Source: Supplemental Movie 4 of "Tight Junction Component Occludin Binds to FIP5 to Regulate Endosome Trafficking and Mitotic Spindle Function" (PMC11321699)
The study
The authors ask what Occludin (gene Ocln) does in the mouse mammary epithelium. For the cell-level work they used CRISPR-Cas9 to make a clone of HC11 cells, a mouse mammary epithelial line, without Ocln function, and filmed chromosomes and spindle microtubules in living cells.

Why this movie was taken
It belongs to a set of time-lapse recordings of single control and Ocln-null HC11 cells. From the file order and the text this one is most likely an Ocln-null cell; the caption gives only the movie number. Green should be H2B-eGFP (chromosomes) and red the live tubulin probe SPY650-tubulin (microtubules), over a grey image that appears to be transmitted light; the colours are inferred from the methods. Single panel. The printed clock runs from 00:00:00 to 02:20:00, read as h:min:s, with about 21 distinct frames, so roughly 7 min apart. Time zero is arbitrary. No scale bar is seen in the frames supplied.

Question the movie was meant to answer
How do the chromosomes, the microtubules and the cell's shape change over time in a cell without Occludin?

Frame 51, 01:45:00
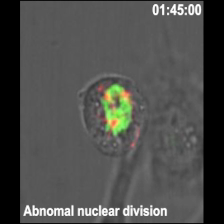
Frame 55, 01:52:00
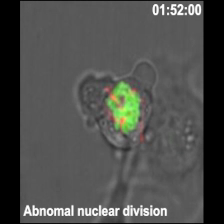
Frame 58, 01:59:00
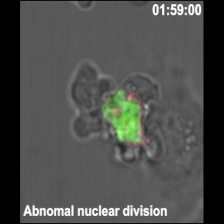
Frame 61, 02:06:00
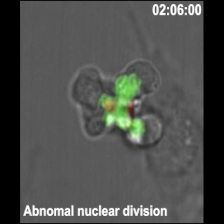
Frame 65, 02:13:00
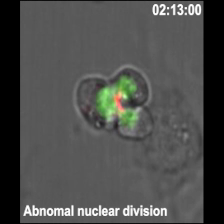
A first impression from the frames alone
The three future lobes seem to arise at the cortex nearest the three tubulin foci. Seen: at 98-112 min the foci lie at a free-side corner, a corner facing the neighbour and the opposite end. At 112 min a granular lobe bulges beside the free-side corner and a clear bleb beside the neighbour-facing corner. By 119 min blebs crowd the opposite end, and at 133 min three H2B-containing lobes lie in about those directions. Known: in normal anaphase the polar cortex softens and can bleb while the equator contracts. Inference: each of three poles may have relaxed its nearest cortex, so apparently chaotic blebbing carried tripolar information into the furrow pattern even though no midzone was seen. The notes link the number of lobes to the number of foci, but not their positions or early bleb sites. Chance alignment in one projected plane is a real possibility.

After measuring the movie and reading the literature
Spindle poles do not clearly predict the lobes
In the one three-poled cell available, the first two surface bulges appear near two of the three spindle poles, but one of them also sits where a small bump had marked the cell edge half an hour earlier, and the final three lobes match the poles no better than chance.

The tests this idea most needs, many tripolar cells in 3D with cortical markers, cannot be run here: there is one scorable cell. The tests that could be run go mostly against a firm map from pole to lobe.

The proposal was that three spindle poles each softened the nearest cortex, so that chaotic-looking blebbing carried the plan of a three-way division. Three tubulin foci are indeed present at 105 and 112 min; at 98 min the third is weak and the layout differs. At 112 min two protrusions stand 21 and 5 degrees from the two upper foci. The third focus has none. Five protrusions follow, then four, then three lobes. With five blebs around a cell, random rotation of the foci already gives a median miss of 20 degrees. The best fits reach p=0.08 and 0.05, or about 0.1 with marking error, uncorrected. The final lobes miss by 48, 19 and 60 degrees, and neither they nor their H2B masses beat random rotation (p=0.62, 0.57).

The left lobe also has a competing forecast. A small bump on the cell edge, present from 70 min, before the three foci appear, lies in the lobe's direction at 105 min (156 degrees for both), closer than its pole. A local weak spot may have set this site; that cause is as untested as polar softening.

Does the angle method work at all? In Movie 1, poles predicted the two H2B masses within 10 degrees in 2 of 2 bipolar cells, but the control's masses then turned by over 40 degrees within minutes. The late mismatch in the tripolar cell is therefore evidence against the map, but not a refutation. The pole-to-bleb step has no positive control: Movie 9 shows blebs at both ends before its chromatin parts, with poles too dim to score.

Nor is a midzone safely absent. Tubulin lies in the clefts at 126 min and in an arc where three lobes meet at 133 min, so midzone signals may have placed the furrows.

The paper prints this cell as Fig 3E-E''' without discussing bleb position; Fig 6 and the supplement do not add it. Polar actin clearance is established in human cells, and patterning by many poles in Dictyostelium.

Verdict: a multipolar exit with bleb sites that may be loosely pole-biased, locally predetermined or chance; low interest.

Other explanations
(1) Chance alignment in one plane. For: p 0.05-0.08, about 0.1 with marking error, uncorrected. Against: the right bleb is 5 deg from its focus. About 50%; overlaps the best explanation. (2) Pre-existing weak or detached spot on the free edge set the left lobe. For: bump at 70-105 min, 0 deg from the lobe at 105 vs 112 min, against 21-29 deg for the focus. Against: one lobe only, hand-marked, and the bump could be a passing surface feature. About 40% for that lobe. (3) Furrows placed by midzone microtubules between poles. For: tubulin in clefts at 126 min and centrally at 133 min. Against: none resolved at bleb onset. About 35%, compatible with the others. (4) Chromatin proximity softens cortex (known). Not separable, since foci sit on the chromatin edge; H2B mass is elongated at 89-98 deg, an axis that does not point at the left lobe; and the left protrusions hold no clear H2B at 126 min. About 15%. (5) Apoptotic blebbing. For: fragments at 140 min. Against: coherent H2B masses in three smooth lobes at 133 min. About 12%.

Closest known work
Nearest: PMC8490981 (opened): human cells clear polar cortical actin in anaphase near chromatin, without needing the midzone ring and requiring Aurora B, also in monopolar exit. Same: cortex patterned without a midzone. Differs: bipolar or monopolar, direct cortical markers. PMC9016623 (opened): multinucleate Dictyostelium clear cortexillin and myosin II around each centrosome, furrows enter aster-free spaces. Same: many poles pattern the nearest cortex. Differs: organism, many nuclei. PMC2289843 (opened): human multipolar mitoses, where a tripolar metaphase gave four nuclei and a tetrapolar one three. PMC9799973 and PMC8065111: abstracts only. Left as new: only the idea that early bleb sites forecast lobe positions in a mammalian tripolar cell, which this cell does not establish.

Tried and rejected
Needed and not possible here: many tripolar cells, 3D pole positions, cortical or RhoA/myosin markers, Aurora A or PP1 perturbation. Automatic outlines failed. A whole-cell rotation after 119 min could rescue the final lobes, but was not independently measured, so was not used. Movie 9 failed as a pole-to-bleb control (dim red); Movie 1 worked for poles to H2B masses only, so the pole-to-bleb step still lacks a positive control. My earlier view that the rim feature was a minor point was revised upward after measuring it. Ten literature searches returned no measurement of bleb sites against poles in tripolar mammalian cells.

